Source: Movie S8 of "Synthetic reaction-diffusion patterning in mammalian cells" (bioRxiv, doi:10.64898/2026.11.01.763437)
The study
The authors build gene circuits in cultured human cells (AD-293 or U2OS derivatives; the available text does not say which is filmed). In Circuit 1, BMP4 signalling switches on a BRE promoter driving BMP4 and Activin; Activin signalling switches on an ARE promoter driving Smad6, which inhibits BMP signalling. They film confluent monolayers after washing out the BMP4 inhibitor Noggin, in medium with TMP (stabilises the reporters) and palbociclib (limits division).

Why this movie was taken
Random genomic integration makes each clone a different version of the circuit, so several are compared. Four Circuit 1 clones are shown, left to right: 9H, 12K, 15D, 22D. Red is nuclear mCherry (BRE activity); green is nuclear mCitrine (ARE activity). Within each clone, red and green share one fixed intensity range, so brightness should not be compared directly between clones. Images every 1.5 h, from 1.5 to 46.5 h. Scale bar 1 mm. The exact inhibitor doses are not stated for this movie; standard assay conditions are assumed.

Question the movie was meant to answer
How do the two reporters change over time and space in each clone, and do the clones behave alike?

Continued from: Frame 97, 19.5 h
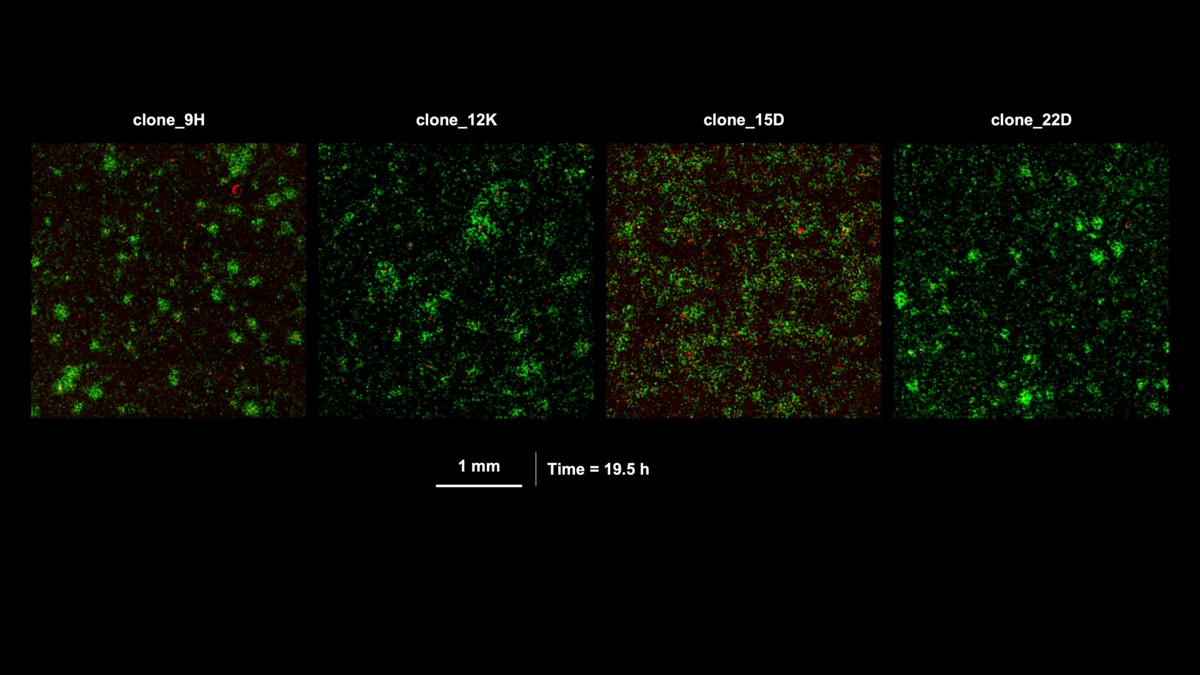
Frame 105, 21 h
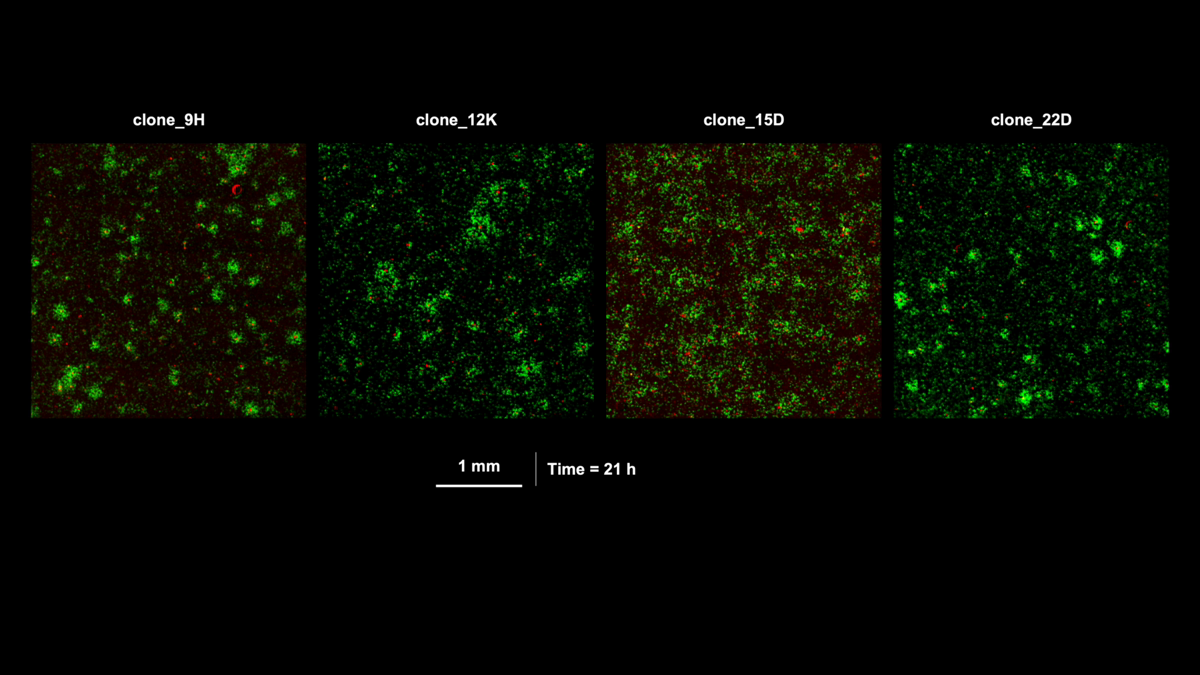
Clone 15D's ARE response is slowing, and both arms of its circuit are now gaining only gradually. From 19.5 to 21 h, mCitrine rises by about 7% within groups that keep their outlines, and the number of clear mCherry-positive nuclei rises by about as much, while most established ones hold steady. For a stabilised reporter, slowing means that loss is catching up with synthesis. One interval is short, but BRE has not visibly fallen, so any Smad6 brake is limiting it rather than switching it off.

Several 15D groups contain bright mCherry-positive cells surrounded by mCitrine-positive neighbours, as expected if BRE-active cells supply Activin locally. Other groups have no obvious mCherry-positive cell, so this remains suggestive.

In 22D the response is still changing locally: one of the strongest clusters on the right gains about a quarter, the cluster beside it dims, and an isolated nucleus near the top of the monolayer turns mCherry-positive with almost no mCitrine around it. That cell is a possible new Activin source without responders yet. Patches in 9H and 12K keep their positions, and scattered nuclei in all three clones fade very slightly, consistent with loss of basal ARE reporter.

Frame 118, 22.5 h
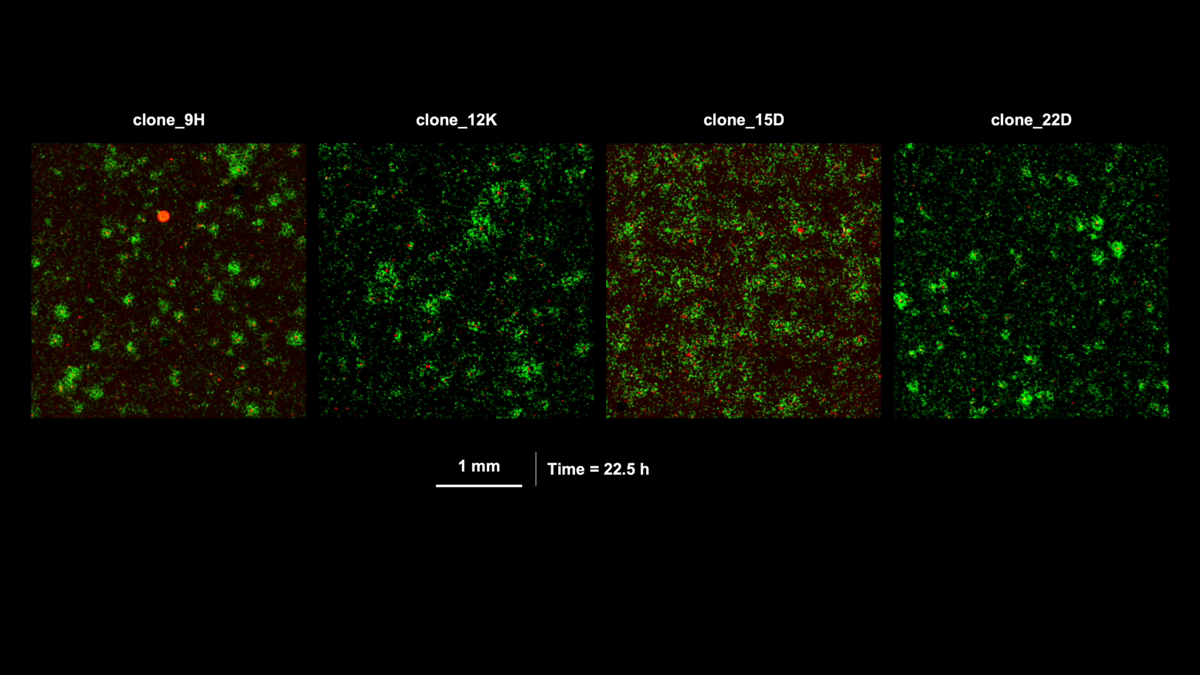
The four clones still show local signalling changes, with neither a travelling wave nor a collapse. From 21 to 22.5 h, overall signal steps up abruptly in 9H, 12K and 15D, in diffuse background as well as nuclei, so part of this gain is probably optical rather than biological.

In 9H, many mCitrine patches are roughly 150 to 200 µm across and hold one or a few mCherry-positive nuclei near their middle. That arrangement fits BRE-active cells releasing Activin that drives ARE for only several cell widths, probably because neighbours capture it or it is diluted into the medium. A few patches have no obvious mCherry-positive cell, so ancestry or a source whose BRE has faded remains possible. The sudden large disc in 9H is far bigger than a nucleus and is probably floating material, not BMP ignition.

Clone 12K shows mCherry in clearly more nuclei, more than the brightness step alone would readily explain, so its BRE arm is probably still recruiting cells. In 22D the isolated mCherry-positive nucleus near the top gains its first mCitrine-positive neighbours, while one cluster to the right keeps dimming. Clone 15D holds both reporters, without separating Smad6 restraint from saturation.

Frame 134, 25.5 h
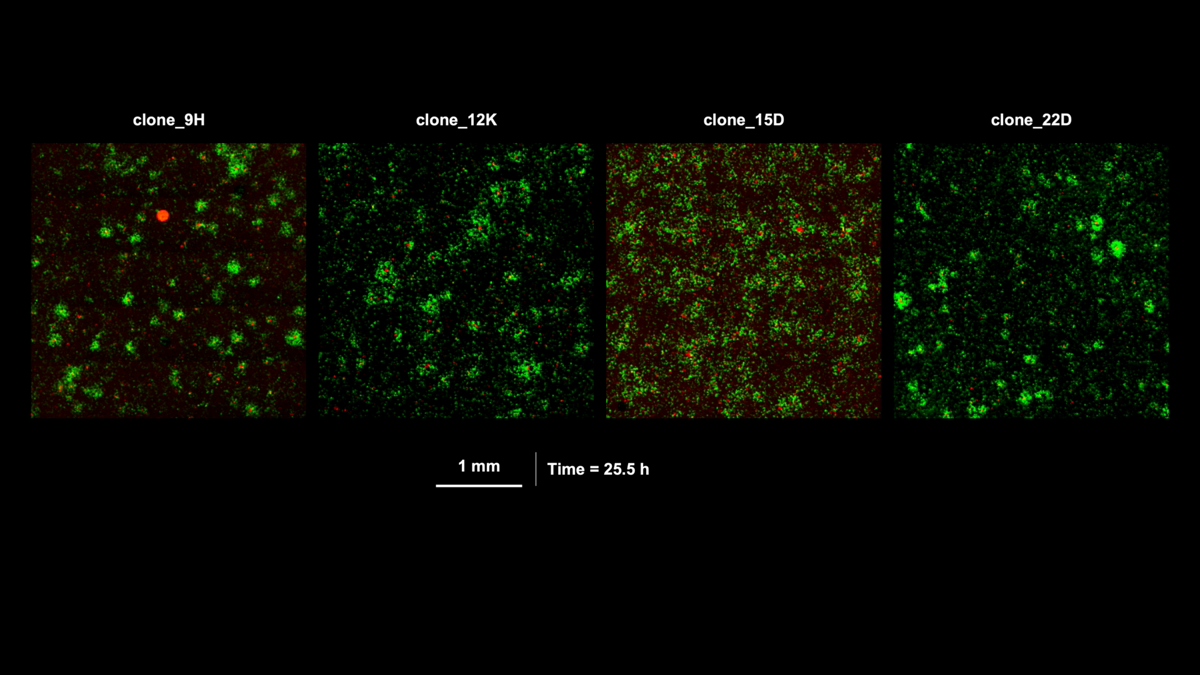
Clone 22D is starting new local ARE responses. The isolated mCherry-positive nucleus near the top of its monolayer had only a few faint mCitrine-positive neighbours at 22.5 h, and by 25.5 h a distinct group has lit up around it. BRE first, then ARE in adjacent cells, is the order expected if that cell releases Activin that its neighbours capture. This is the clearest support so far for a local relay, though it is one example.

The brightest 22D clusters, also built around mCherry-positive nuclei, strengthen further, while a few others and many scattered nuclei dim. Some of the fading groups still contain mCherry, so lasting BRE reporter does not guarantee lasting ARE activity: a stabilised reporter can outlive its source, or neighbours may lose sensitivity to Activin.

Clone 9H is also turning over. About a quarter of its patches lose ground, mainly near the top left and lower left, and its scattered ARE signal falls by about a third, while a few patches, some with mCherry-positive centres, gain. In 12K several small groups grow around mCherry-positive nuclei while the largest cluster begins to fade. Clone 15D stays near its plateau, without a visible BRE shutdown.

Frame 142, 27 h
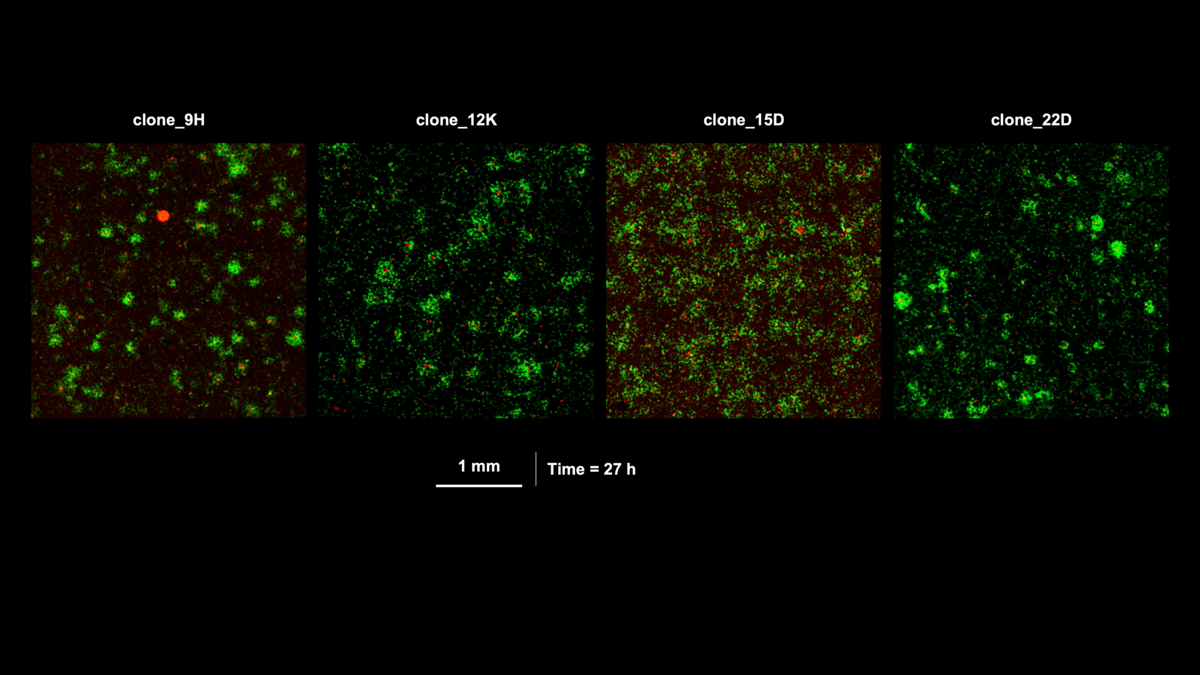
Clone 22D keeps building short-range ARE responses around single BRE-active cells. The group that appeared near the top of its monolayer strengthens around its mCherry-positive nucleus, and mCitrine also brightens modestly beside one or two other mCherry-positive cells lower down. This adds to the evidence for a local Activin relay, though several other mCherry-positive nuclei still lack responding neighbours, so source strength or maturity probably varies.

The two brightest 22D clusters stay about 200 µm across, and BRE remains confined to one or a few central nuclei. If those cells also release BMP4, their neighbours do not visibly relay it. Activin-induced Smad6 could be making the neighbours refractory, although too little BMP4 or weak responsiveness would look the same. Some central nuclei appear to carry both reporters, so ARE activity there has not erased BRE signal, as stable mCherry would allow.

Clones 9H, 12K and 15D change little: 9H and 12K keep their patches, and 15D stays near its plateau.

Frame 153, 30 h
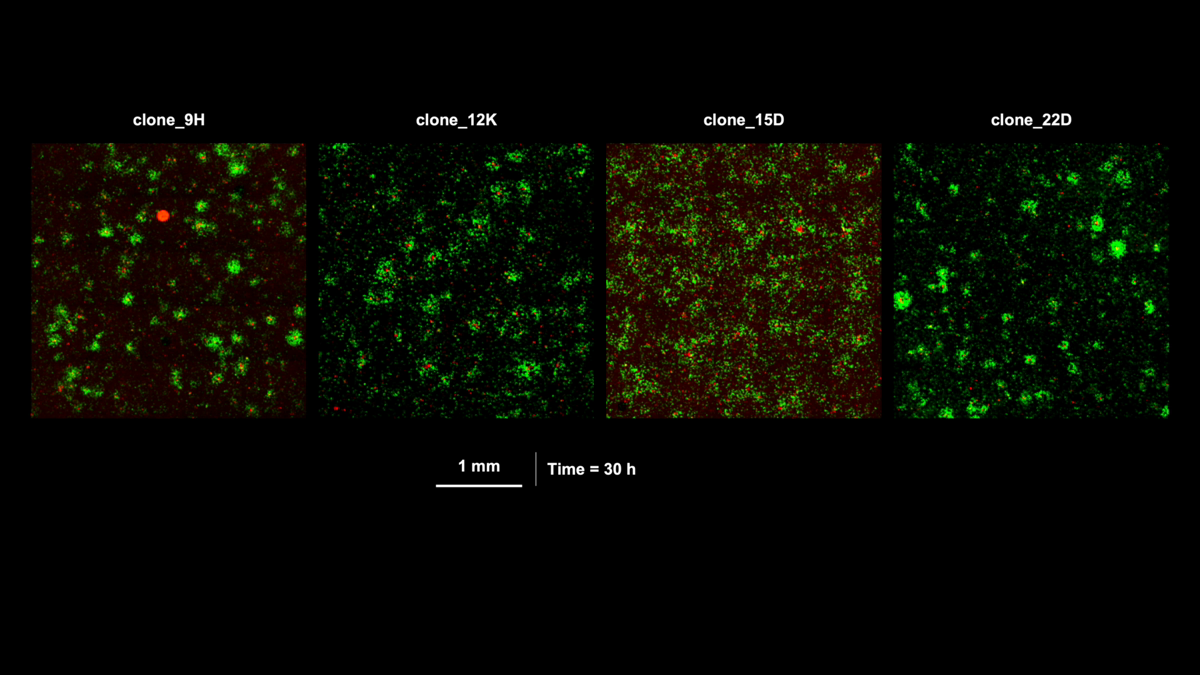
Clones 22D and 9H are turning over their local ARE responses: some groups build while others fade. In 22D, from 27 to 30 h, mCitrine strengthens in small groups around or beside mCherry-positive nuclei in the middle and left of the monolayer. A ring lower down and a small group next to one of the brightest clusters both dim. Fading despite TMP suggests that reporter synthesis there has dropped, through weaker Activin supply or desensitisation to Activin; stable mCherry cannot tell these apart.

The two brightest 22D clusters barely widen, which fits Activin release balanced by capture and dilution. One keeps a distinct mCherry-positive centre that looks slightly stronger, so ARE activity around it has not visibly silenced the presumed source. Smad6 made in neighbours would not restrain that cell directly.

In 9H a new patch starts left of the middle: nuclei that turned mCherry-positive by 27 h gain mCitrine-positive neighbours, more than doubling the local signal by 30 h, while several older patches dim. In 12K, groups around newer mCherry-positive nuclei grow as the largest cluster and one below it fade. Scattered nuclei in 12K and 22D dim further. Clone 15D remains on its plateau, with no clear loss of BRE reporter.

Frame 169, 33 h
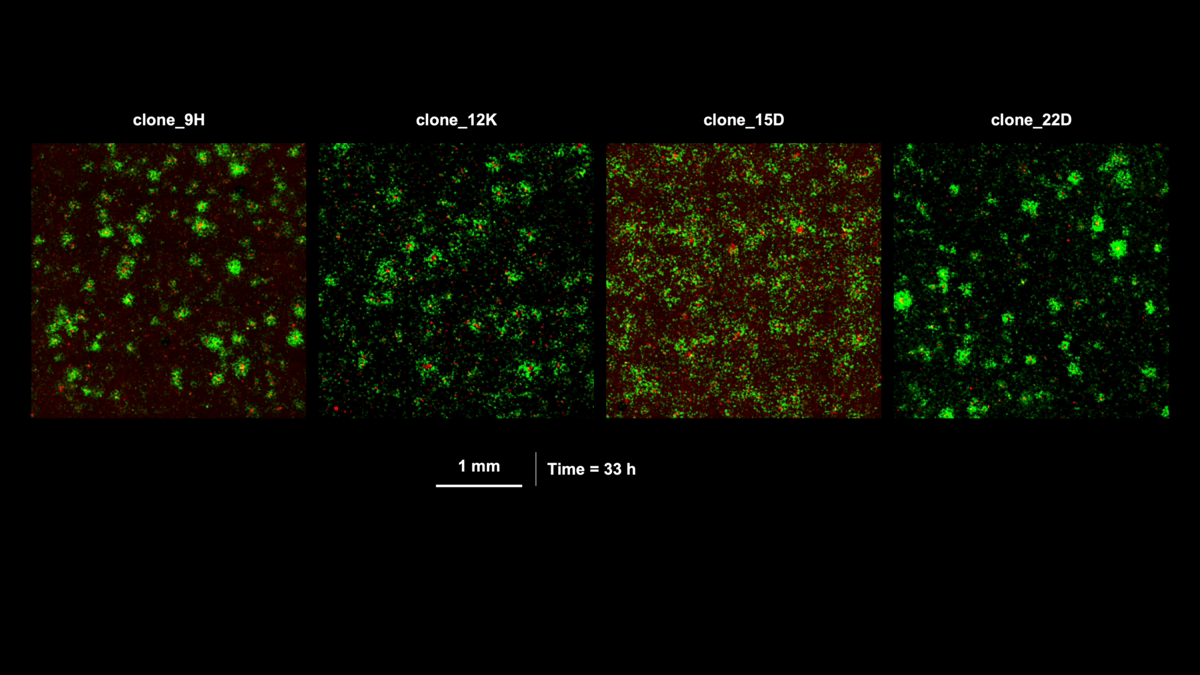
Clone 9H is replacing some of its local ARE responses with new ones. From 30 to 33 h, the loose patch left of the middle nearly doubles its mCitrine around several mCherry-positive nuclei, and other patches gain denser mCitrine around mixed-reporter centres. BRE and ARE strong together at these centres fits continued BMP-driven Activin release, with any Smad6 brake too weak there to stop BRE output. Other patches, including older ones at the top and bottom, dim, even where mCherry persists. The large disc has vanished, supporting floating material.

In 22D, the main clusters and several smaller groups strengthen without spreading far, again consistent with short-range Activin, while a few older groups and scattered nuclei continue to fade. In 12K, clearly more nuclei show mCherry, many in clusters with mCitrine-positive neighbours around them, although a field-wide brightness step at 33 h exaggerates the gain. One of its older clusters still loses mCitrine despite that step.

Clone 15D otherwise holds its plateau. One compact mixed-reporter spot appears abruptly, so it is more likely debris than a new BMP response.

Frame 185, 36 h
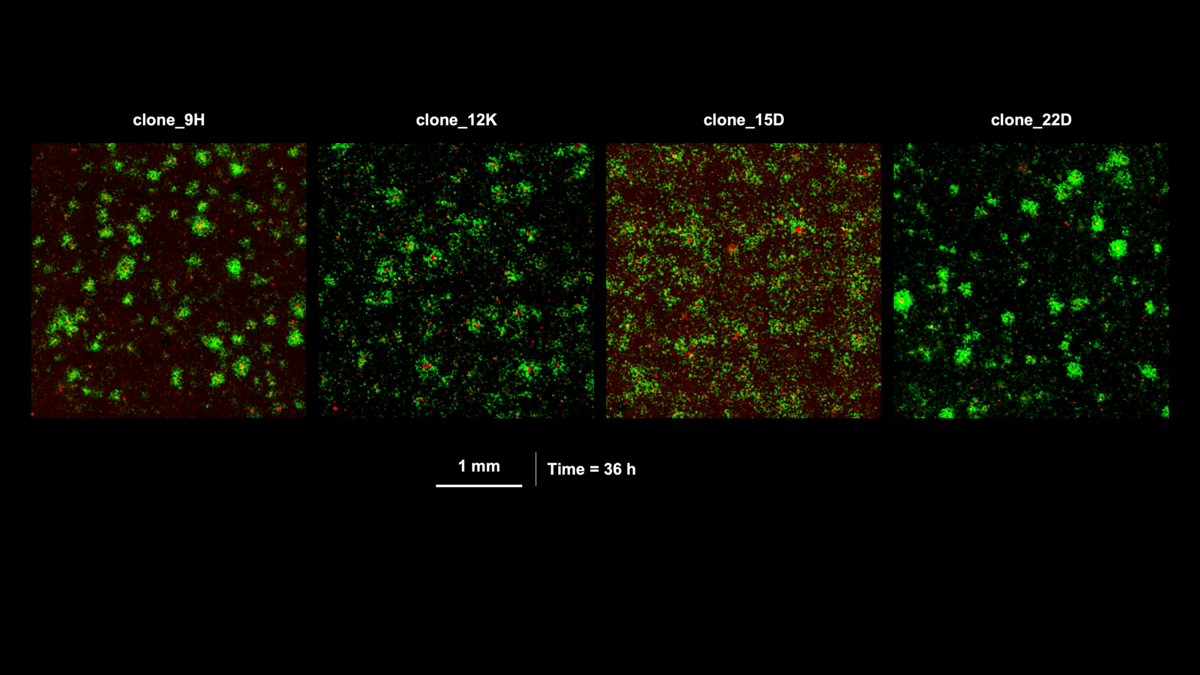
Clone 22D is recruiting new ARE-positive neighbours around cells that already had BRE on, which strengthens the case for a local Activin relay. Two sites, one just below an upper cluster and one beside a mid-monolayer cluster, held clear mCherry-positive nuclei by 30 h with little mCitrine. Their surroundings were partly lit at 33 h and gained two- to threefold by 36 h. The delay fits BRE-active cells accumulating enough Activin to drive Smad2/3 in adjacent cells. Other mCherry-positive nuclei still lack responders, so BRE activity alone does not guarantee sufficient Activin.

The two brightest clusters hardly widen, so older responses stay confined while new ones start. A looser group near the top dims although its mCherry persists, so either supply or sensitivity has dropped behind a stable BRE reporter.

In 9H, about a third of patches become denser, including several with mCherry-positive centres, and a few fade. In 12K, small groups around mCherry-positive nuclei gain while an older cluster keeps dimming. Clone 15D remains near its plateau; its compact mixed spot stays put at constant brightness, which fits settled debris better than reporter accumulating in a cell.

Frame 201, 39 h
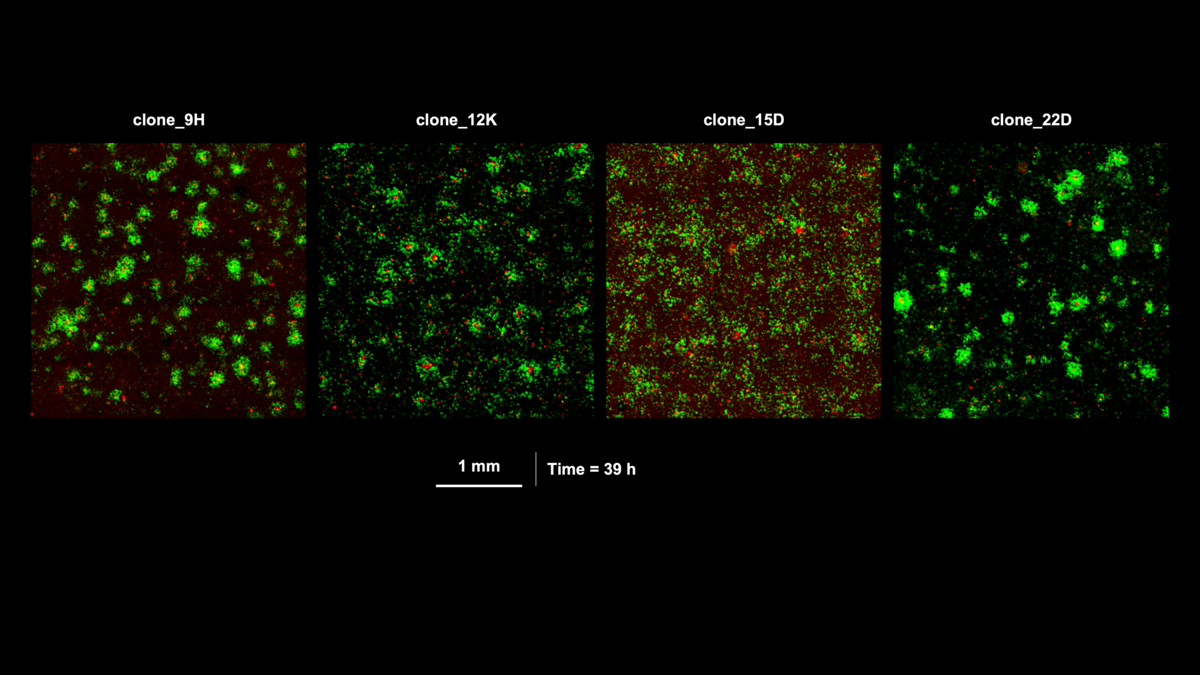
Clone 22D is still igniting new local ARE responses around cells with BRE already on. At 36 h, an mCherry-positive nucleus just right of the paired mid-monolayer clusters had few mCitrine-positive neighbours. By 37.5 h a small group had begun to light up around it, and this was clearer at 39 h. This repeats the BRE-then-ARE order expected of an Activin relay. The two touching upper clusters also fill in around their separate mCherry-positive centres, as expected if neighbouring sources have overlapping Activin ranges. Nearby, a pair of mCherry-positive nuclei still lacks a dense responding group, so BRE activity alone remains insufficient.

The mCherry-positive centre of one bright right-hand cluster strengthens or at least persists while the cluster scarcely widens. Any Smad6 brake has therefore not visibly stopped BRE there, though stable reporter could hide a slowdown.

In 9H, about a quarter of patches become denser, especially the large lower-left one, while a few older ones fade. Clone 12K's mCherry-positive nuclei increase by about a fifth, and its main BRE-centred groups hold or gain as an older cluster keeps dimming. Clone 15D stays near its plateau without BRE shutdown.

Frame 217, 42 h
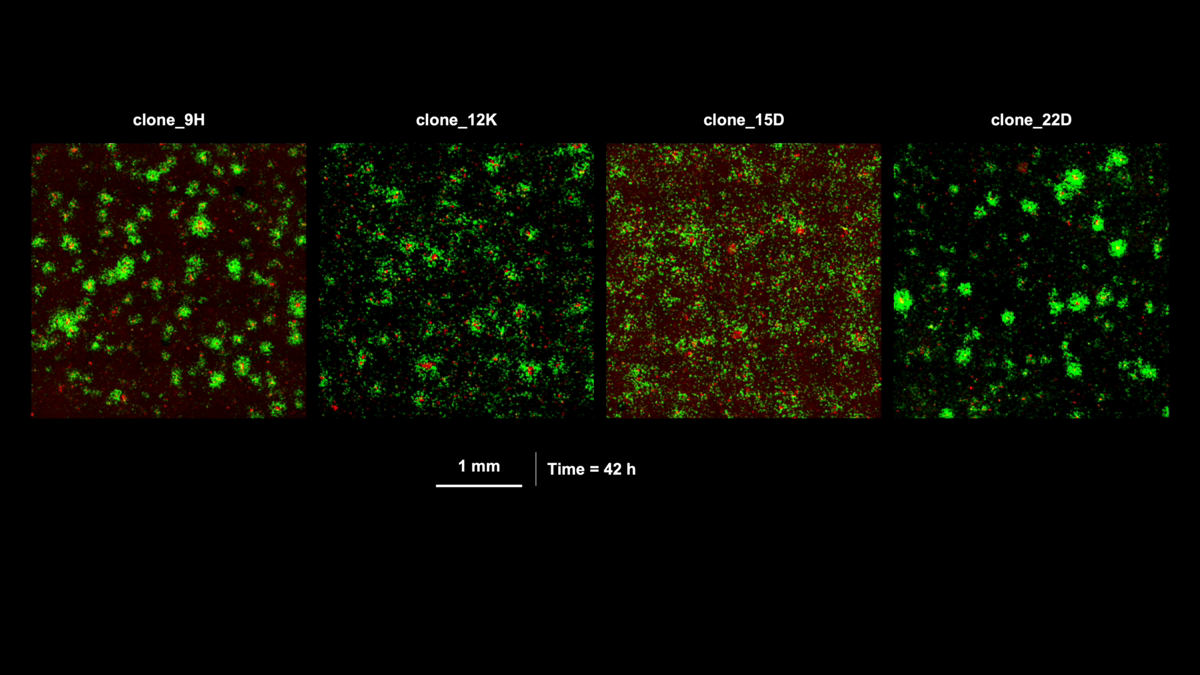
Clone 9H is consolidating and extending its local ARE responses without spreading them as fronts. From 39 to 42 h, the elongated mid-left patch gains about half in mCitrine along its fainter tail, the large lower-left patch becomes denser, and in all about 30% of patches strengthen while a few, at the right edge and top, fade. The strong upper-right patch keeps its mixed-reporter centre. Continued Activin supply within a limited capture range would explain local filling, though TMP-stabilised mCitrine could build up at a constant rate of synthesis. Isolated mCherry-positive cells, including a bright site beside a small ring of mCitrine-positive cells near the bottom, have still not recruited dense groups, so BRE activity does not reliably predict the ARE response.

In 22D, the youngest group, just right of the paired mid-monolayer clusters, roughly doubles its mCitrine around its mCherry-positive nucleus, so a local response is still being built. The upper touching clusters change little, and older groups at the left and top keep fading. Clone 12K keeps its mCherry-centred clusters, with modest gains in some. Clone 15D holds both reporters across the monolayer, which still leaves Smad6 restraint and saturation unresolved.

